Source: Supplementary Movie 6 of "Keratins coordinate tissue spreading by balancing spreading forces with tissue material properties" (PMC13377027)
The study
The authors examine what keratin intermediate filaments do in zebrafish embryos during epiboly, when the enveloping cell layer (EVL), a thin epithelium at the surface of the blastoderm, spreads over the large yolk cell. They alter keratins or pulling forces and film live embryos.

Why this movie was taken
It compares a control with an embryo in which two type II keratins are targeted. Both are Tg(krt18:Krt18-GFP), carrying GFP-tagged keratin 18. Left, "Control MO": 2 ng control morpholino at the one-cell stage. Right, "Keratin MO": 1 ng keratin 4 plus 1 ng keratin 8 morpholino at the one-cell stage. Lateral view. The signal is Krt18-GFP; the display runs from green through yellow to white, apparently with brightness (this colour scale is not explained). Asterisks on the right were added by the authors. About 10.25 min per frame, 70 frames; the printed clock runs from 04:00:00 to 15:47:46 (hours post fertilization). Scale bar 100 µm.

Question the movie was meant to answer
How do the Krt18-GFP signal and the EVL compare over time between the two embryos?

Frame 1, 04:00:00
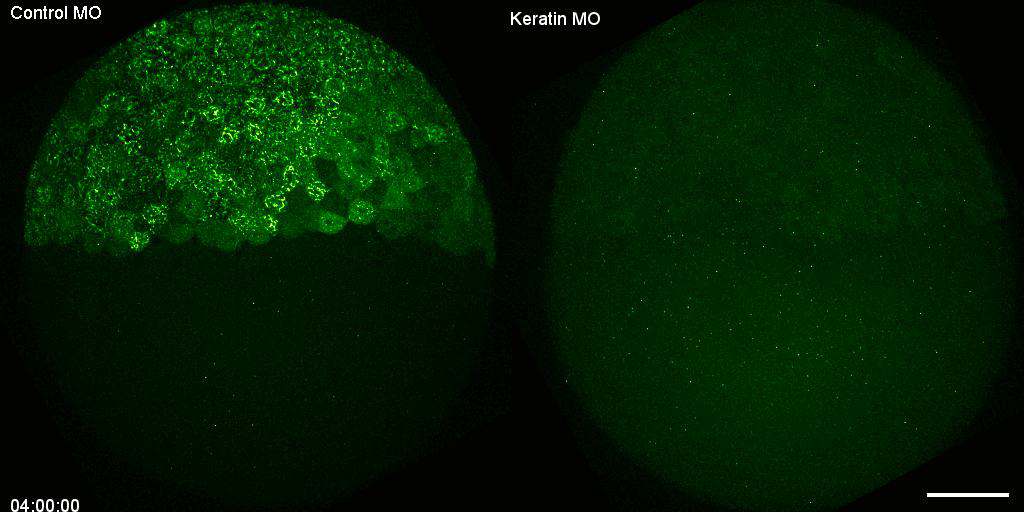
In the zebrafish embryo, the EVL is a one-cell-thick epithelium over the deep cells of the blastoderm. Its margin attaches to the yolk syncytial layer, whose actomyosin machinery helps pull the sheet toward the vegetal pole during epiboly (PMC12912265). Keratins assemble as type I/type II pairs, so Krt18-GFP, a type I protein, needs partners such as Krt4 and Krt8 to form filaments. A type I keratin without a partner is probably unstable: in mouse bladder, losing K7 lowers K18 protein without lowering its mRNA (PMC3669307). Targeting both partners therefore tests whether the EVL can build a keratin network, and how it spreads if it cannot.

At 4 hpf, before much spreading, the control blastoderm caps the animal half of the embryo, with a scalloped margin of rounded cells above the bare yolk. Its surface cells already contain Krt18-GFP, but at uneven levels: some are diffusely labelled, with dark centres that are probably nuclei, while others hold bright granules and short curved pieces. These pieces are probably parts of coarse filament webs too fine to resolve here, since the study's close-up movies show such webs in EVL cells at 04:00 and 04:30. No network yet joins the sheet.

The keratin morphant has almost no Krt18-GFP above the yolk's haze, though a faint blastoderm edge lies at a similar latitude. This fits loss of unpaired Krt18, but lower transgene expression could also contribute.

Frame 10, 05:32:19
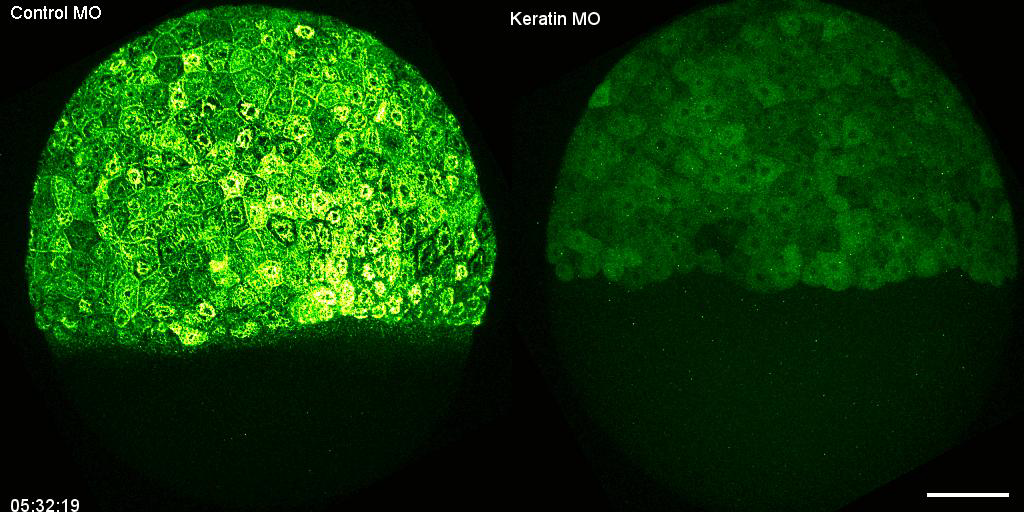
The control EVL is extending patchy keratin webs into a network that fills each cell while the sheet spreads. What look like granules and short pieces first give way to curved filaments, then to bright rings around dark, probably nuclear, centres. By now meshes fill many cells and thin lines trace cell borders, where keratins in other epithelia anchor at desmosomes. Several dim marginal cells fill in late, so assembly is not synchronous. A speckled Krt18-GFP belt also appears in the yolk just ahead of the margin, probably in the yolk syncytial layer.

Morphant EVL cells now contain Krt18-GFP, but it is diffuse around dark nuclei, with no visible filaments. This refines the earlier note: the transgene is active and Krt18 is not all lost, so the stronger defect is in assembly, though fine filaments could be missed at this low signal.

The control margin has advanced roughly 100 µm and smoothed; the morphant's has moved about 60 µm and remains scalloped. Slower spreading could reflect keratin loss, but a general morpholino delay is also possible.

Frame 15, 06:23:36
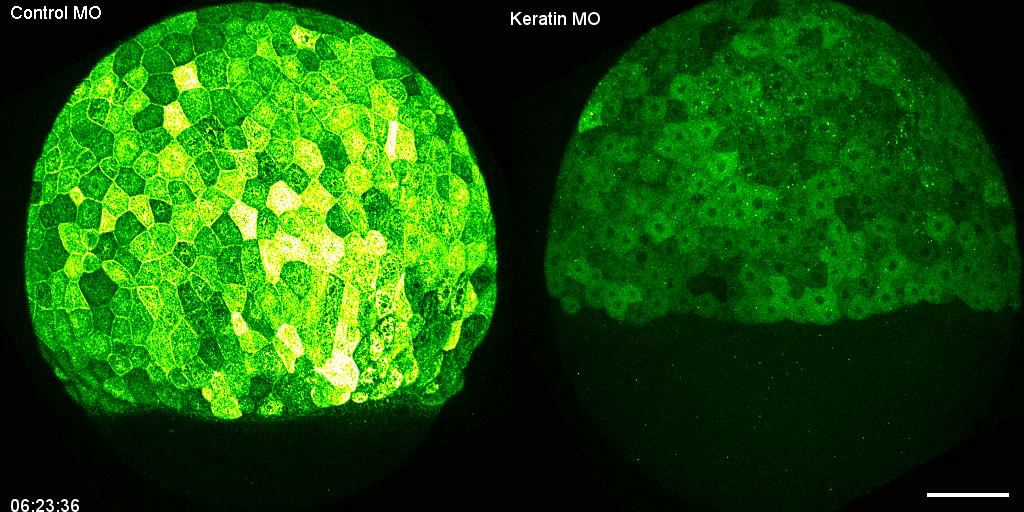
The control EVL is now passing from coarse keratin webs to a dense, cell-filling network. Over the first half hour most perinuclear rings give way to fine mesh and borders sharpen. A cluster beside the margin lags, keeping rings and coarse webs. Krt18-GFP also rises unevenly, leaving near-saturated cells beside dim neighbours, probably from differing transgene expression. Saturation could hide coarse filaments in the brightest cells.

The control margin advances about 100 µm, and several cells near it lengthen along the animal-vegetal axis, as expected if the yolk-side machinery pulls on the sheet. The speckled belt narrows, perhaps as the EVL covers the yolk syncytial layer or that layer contracts.

The morphant's Krt18-GFP increases only modestly and stays diffuse around dark nuclei. Scattered bright puncta become clearer late, possibly small keratin aggregates. Its margin moves about 40 µm, so the lag is widening. Morphant cells still spread, so a filament network visible at this resolution is not essential for movement, but a general delay remains possible.

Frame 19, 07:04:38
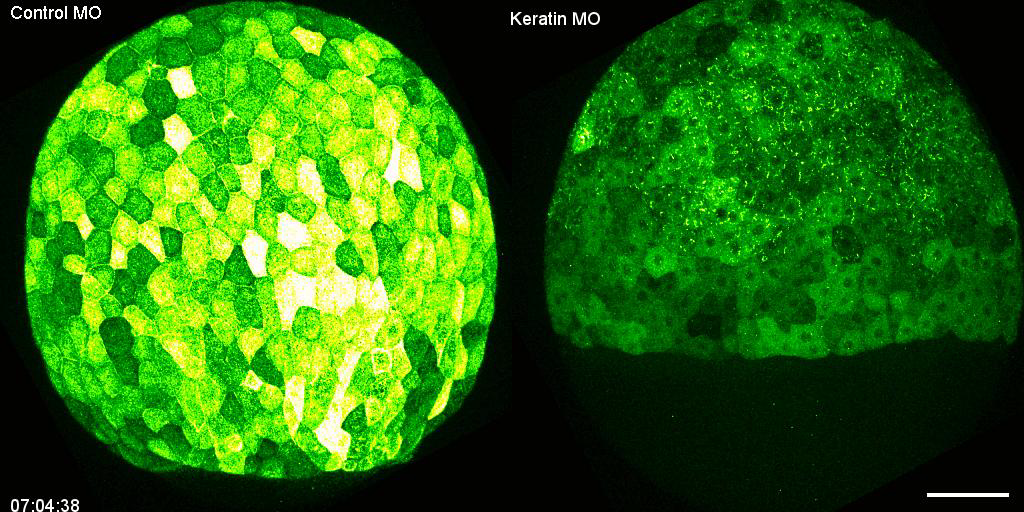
Keratin assembly has become visible in the morphant EVL, but only in short pieces. Over these 40 minutes its sparse puncta nearly triple in density in the animal and middle regions, and many become short rods or curved fragments. "Aggregates" is therefore probably too narrow a reading: growth from dots to rods suggests filament assembly, though far short of the webs that control EVL cells hold from the start of the study's movies. Krt18-GFP may be pairing with residual Krt4/8 or another type II keratin. The rows nearest the margin stay diffuse around dark nuclei, and the control's marginal cells also matured late, so assembly may start later there.

The control's lagging marginal cluster mostly replaces its rings and coarse webs with finer mesh, leaving one cell with a bright rim. Krt18-GFP keeps accumulating, and saturation increasingly hides network detail.

The control margin advances about 70 µm, the morphant's about 40 µm. The morphant margin also loses much of its scalloping, suggesting tension is building there. The gap between the two margins still widens, but more slowly.

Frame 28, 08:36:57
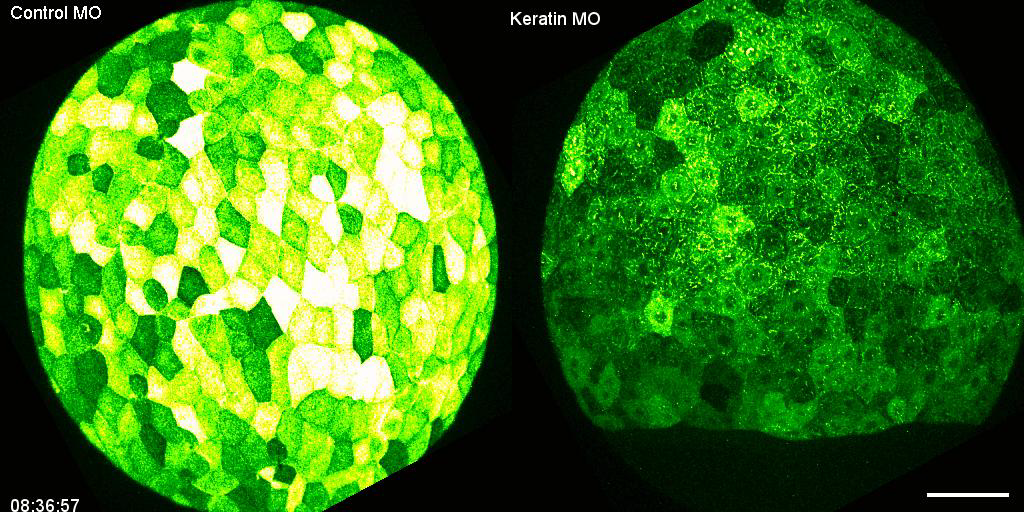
Keratin assembly in the morphant EVL is spreading toward the margin, while the control EVL remodels cell by cell beneath a nearly saturated Krt18-GFP signal. In the morphant, fragments become finer, more numerous and reach rows that were diffuse before, supporting later assembly near the margin. The last rows remain mostly diffuse around dark nuclei, and only a few cells brighten strongly, so no control-like network has formed.

In the control, several cells pinch at the waist as neighbours are drawn to the pinch. The dimmest elongated cell splits across its length into two equally dim, unequal-looking parts. Cytokinesis is the likeliest reading, with the network remodelled to let the cell divide; extrusion could explain some other pinches. Known EVL divisions often follow the long axis, which can relieve tension.

The morphant margin advances about 100 µm at its earlier pace and stays smooth. The control margin leaves view, so the lag can no longer be measured directly, but the morphant has not reached the control's 07:04 position.

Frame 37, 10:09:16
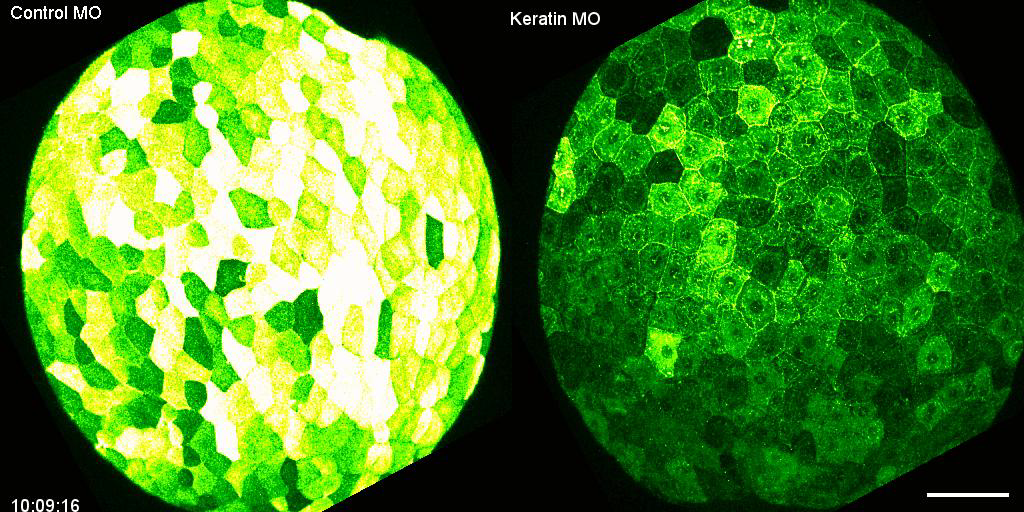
Keratin in the morphant EVL is shifting from scattered fragments toward lines at the cell edges. Cytoplasmic fragments thin out from about 09:07, while fine Krt18-GFP lines appear along borders, first in the animal and middle regions. By 10:09 many cells there have continuous polygonal outlines, with puncta or partial rings around dark nuclei. Fragments might be captured at desmosomes, or new filaments might start there, as in cultured keratinocytes, where keratin gathers at new desmosomes before filaments form (PMC7010626); no fragment can be followed to an edge here. Residual Krt4/8 or other type II keratins could supply the partner. The control showed border lines by 05:32, so assembly is delayed rather than absent. Even so, no dense mesh is visible, and the marginal rows remain diffuse.

The control keeps accumulating Krt18-GFP, and saturation increasingly hides its network. A large dim, elongated cell pinches, then separates across its length into two similarly dim parts between 09:07 and 09:28, adding support for division.

The morphant margin advances roughly 85 µm, slightly unevenly, and nears the edge of view. Its EVL thus spreads steadily with a sparse, late keratin system.

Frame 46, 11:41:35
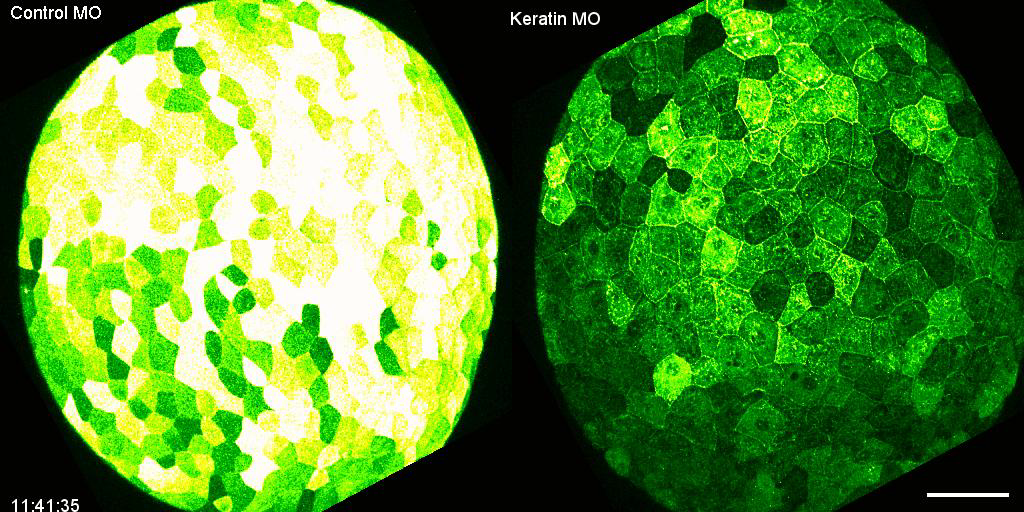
Keratin in the morphant EVL is now building up both at cell borders and inside cells. Krt18-GFP lines sharpen into more continuous outlines and reach rows closer to the margin, while many perinuclear rings and dark centres give way to granular or short-filament texture. The most vegetal cells remain faint and mostly diffuse, and no control-like mesh is resolved.

Morphant cells also appear to divide. A dim polygonal cell in the animal half is whole at 10:19, pinched at the waist by 10:29 and in two parts by 10:40, as the labelled neighbours on either side are drawn in until they touch between the halves. From about 11:51 the halves begin to meet again. This is what cytokinesis in a cohesive sheet would look like, with neighbours held to the furrow and daughters then rebuilding their contact, although no nuclear or membrane marker confirms it. Elsewhere, well-labelled cells that touch only at a narrow contact were already separate cells by 10:19-10:40. In the control, several dim cells split into equally dim pairs, one abruptly by 11:41. Cytokinesis is likeliest in both embryos, so it probably does not require a dense keratin network.

Control Krt18-GFP saturates still more of the animal region, and the morphant margin can no longer be followed.

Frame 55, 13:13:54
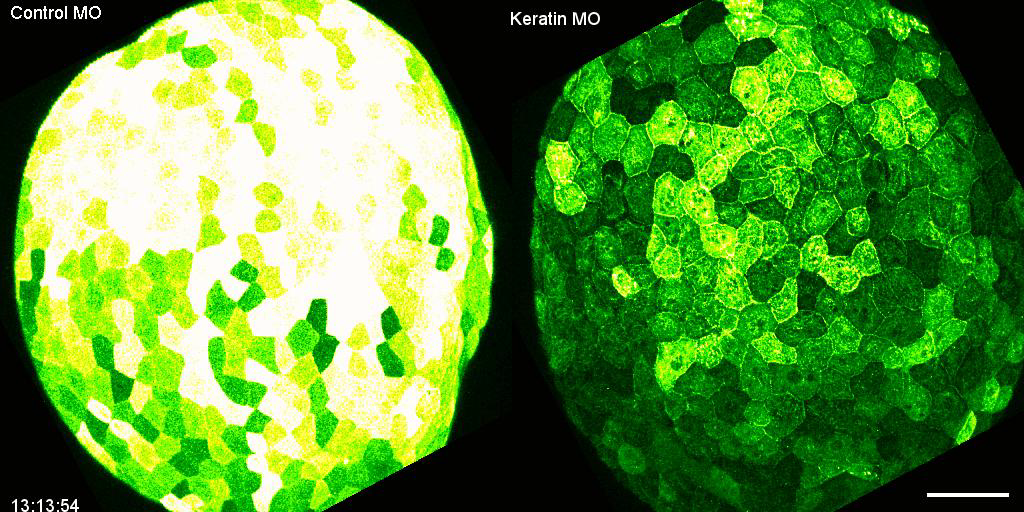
The morphant EVL is becoming more irregular while Krt18-GFP keeps accumulating in it. Many middle and animal cells take on granular or short-filament texture inside bright outlines, and outlined cells now appear further into the vegetal rows, extending the late assembly. No control-like mesh is visible.

Several labelled morphant cells also shrink at the surface and round up. One triangular cell keeps only a point contact with a larger neighbour at 12:32, draws away from it between 12:43 and 13:03 and is a small rounded cell by 13:13. Nearby borders turn from straight to wavy, and faint parallel streaks appear in an adjacent dim patch from about 12:32. The sheet is probably losing tension or buckling locally as the embryo beneath changes shape; apical constriction, early extrusion or division could explain individual small cells.

Control dim cells, including earlier daughter pairs, mostly keep their neighbours and straight borders even as the embryo's contour flattens and bulges, so the keratin-rich sheet looks more stable. Saturation now hides roughly half of its surface.

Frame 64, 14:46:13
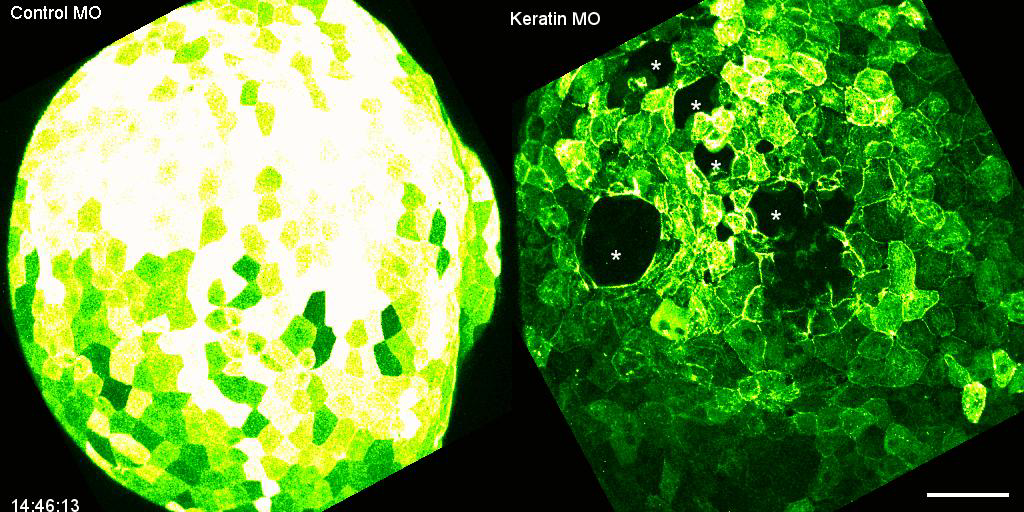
The morphant EVL fails as a continuous sheet. Until 14:35 its labelled cells keep shrinking, rounding and brightening at their borders, with only small dark gaps, mostly at junctions. The embryo is also changing shape or shifting: its animal flank moves outward about 15 µm between 14:25 and 14:46, half of it before any large hole is visible. Between 14:35 and 14:46 several holes open (the authors' asterisks), where EVL cells had covered the surface. One lies where a cell had been rounding since about 13:13, so such sites may be weak points.

Two holes are far wider than a cell. One is smooth and round, about 90 by 100 µm, with a Krt18-GFP-rich rim; neighbours are stretched along it or crowded between holes, suggesting recoil of tissue under tension. The other is slightly larger, roughly 120 by 145 µm, and ragged, with keratin-rich strands along its edge and dim remnants inside, more like torn or collapsing cells. My earlier emphasis on lost tension now looks incomplete: local slackening probably preceded or accompanied rising load elsewhere. Sparse keratin could explain this weakness, but cell death or morpholino toxicity could contribute.

The control EVL also gains a cluster of small, rounding cells from about 14:15, perhaps dividing or extruding, yet stays continuous as the embryo bulges beneath it.

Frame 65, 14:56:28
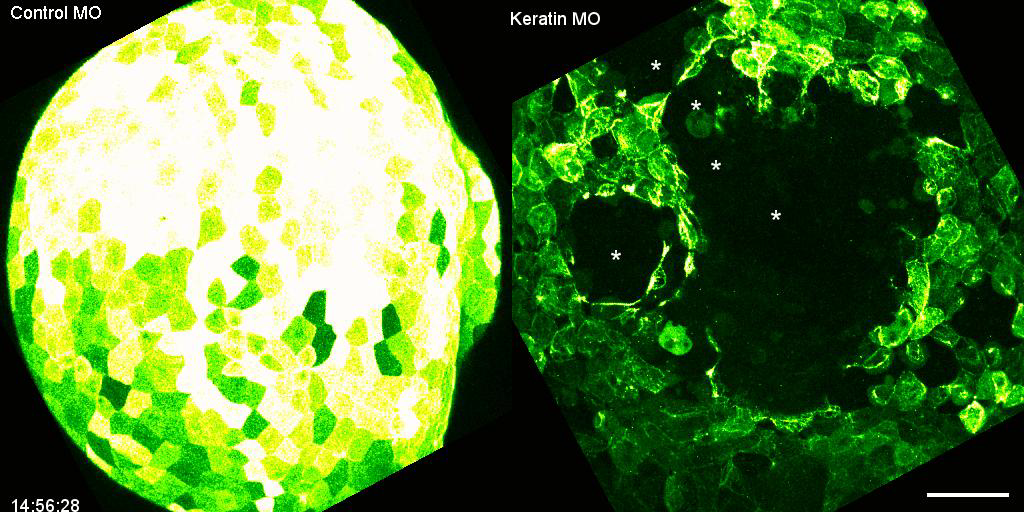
The morphant EVL's local breaks become a runaway rupture. In about 10 minutes the central and animal-side holes merge into one gap roughly 330 by 430 µm, as the tissue between them gives way, and a new gap about 80 µm across opens toward the opposite flank. Each lost contact probably shifts load onto neighbours that the sparse keratin cannot hold together.

Recoil alone does not explain the main gap's size: a recognisable tall cell beside it moves outward only about 20-30 µm, while many cells between it and the earlier hole disappear, so cells probably detached or lysed too. Survivors bunch at the edge, some drawn into keratin-rich strands, and a few dim, rounded cells lie inside the gap. The round hole grows as well, by about 60% in area to some 130 µm across, and its smooth rim breaks up. No purse-string-like closure is under way at either wound, so the rim seen earlier did not mark the start of healing.

Krt18-GFP cannot show whether unlabelled deep cells or yolk survive beneath. The control EVL barely changes and stays continuous. Toxicity remains possible in the morphant.

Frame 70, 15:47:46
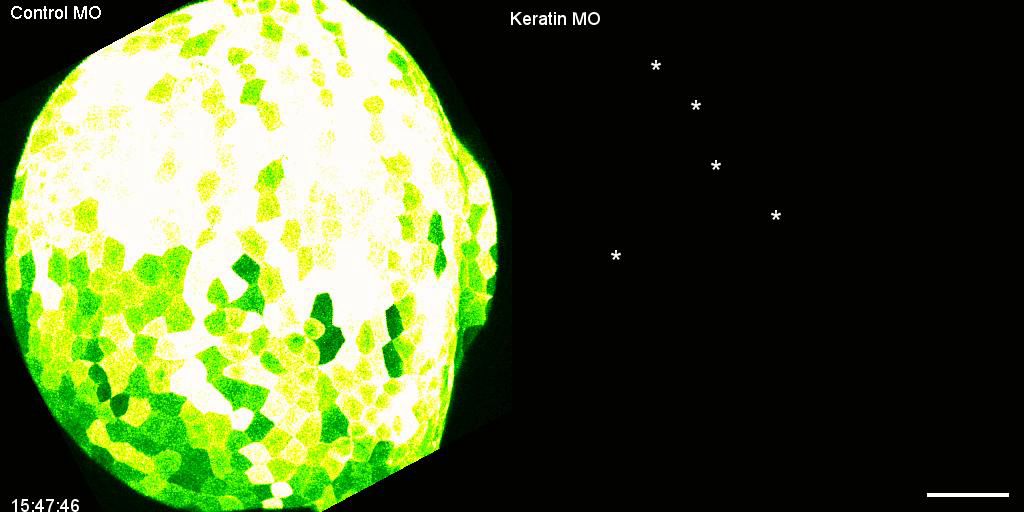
The morphant embryo disintegrates within about 30 minutes of its first large holes. By 15:06 the round hole has joined the main gap and only islands of EVL remain at the periphery. By 15:16 these too are gone, leaving loose rounded cells with diffuse Krt18-GFP and displaced clumps of tangled, keratin-rich strands. The strands outlast the cell outlines, so the filaments themselves seem durable; what failed was probably the continuity between cells. The whole embryo is probably collapsing, perhaps with yolk rupture, so mechanical failure and general cell death can no longer be separated. From 15:27 the panel is uniformly black, without even background haze, so it has probably run out of recorded data and shows nothing about the remaining cells.

The control EVL remodels widely but stays continuous. Small rounded cells with bright rims, first a local cluster, spread through much of the vegetal area by 15:47, and between 15:06 and 15:16 a dim vegetal cell pinches into smaller, equally dim parts. Division is likely for that cell; the many small cells could be dividing, constricting or starting to extrude, so the control is not quiescent. None of them opens a gap. This fits a keratin-rich sheet tolerating such remodelling, but one embryo per condition cannot exclude morpholino toxicity.

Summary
The EVL spreads over the yolk while building keratin filaments, which pair type I Krt18 with type II partners such as Krt4/8. In the control, patchy keratin at 04:00 became cell-spanning meshes with border lines by 05:32 and dense networks by 06:23. The signal then progressively saturated. The margin left view by 08:36, and the sheet stayed continuous to 15:47 despite pinching, probable divisions, late rounding of many cells and a changing embryo contour.

In the morphant, Krt18-GFP was nearly absent at 04:00, diffuse by 05:32, and in short fragments by 07:04. Cell outlines appeared by 10:09, and interiors partly refilled by 11:41, without a control-like mesh. The margin lagged but kept advancing. Cells rounded and borders grew wavy by 13:13, large holes opened between 14:35 and 14:46, and the embryo disintegrated by about 15:16. Keratin probably helps the sheet hold together under load, more than it permits movement itself. The black panel from 15:27 carries no biological information.

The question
The movie answers the descriptive question clearly, the causal one only partly. Krt18-GFP is weaker, later and sparser in the morphant: compare 04:00, 07:04 (dense control network, short morphant fragments) and 10:09 (bright, partly saturated control, fine morphant outlines). Morphant EVL spreading lags: by 07:04 its margin has moved about 150 µm, the control's about 280 µm, but neither can be followed to closure here. The control EVL remains continuous at 14:46 and 15:47, while the morphant's has several holes at 14:46 and is lost by 15:16. Control saturation prevents late comparison of network structure. The control panel is also the recording shown in the study's Movie 1, where the same frames are labelled 11.25 rather than 10.25 min apart, so it is not an independent control and its clock is uncertain by about 10%. One embryo per condition, without rescue in this movie, cannot separate keratin loss from delay or toxicity, although total morpholino dose was matched at 2 ng. In the study's Movie 8, krt8 knockdown alone nearly removes Krt18-GFP structure and krt8 mRNA restores part of it, which supports a specific effect on keratin assembly but does not test the rupture.

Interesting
1. The morphant holes open in the animal and middle EVL, not the faint vegetal rows. Before rupture the tissue at the asterisks ranged from dim to bright for that region, so local load or uneven keratin between neighbours may matter more than keratin level alone. The location is clear; the cause is uncertain. Laser cuts before 14:35, with a membrane marker, would map tension and show whether cells tear apart, extrude or lyse.

2. Marginal cells assemble keratin later than animal cells, plainly in the morphant (at 07:04 puncta are dense animally and near absent at the margin) and more modestly in the control, so timing may depend on position, perhaps through tension or cell maturity. Altering yolk-side actomyosin pulling while imaging endogenously tagged keratin would test it.

3. Morphant Krt18-GFP eventually lines cell borders, suggesting residual Krt4/8 or another type II partner. Late assembly is clear; the partner is unknown. In cultured keratinocytes, keratin filaments can begin at new desmosomes (PMC7010626). Krt4/8 staining and combined null mutants would identify the partner, and desmoplakin co-imaging would show whether the lines are desmosomal. Morpholino-resistant Krt4/8 should rescue integrity as well as assembly if keratin loss causes the rupture.

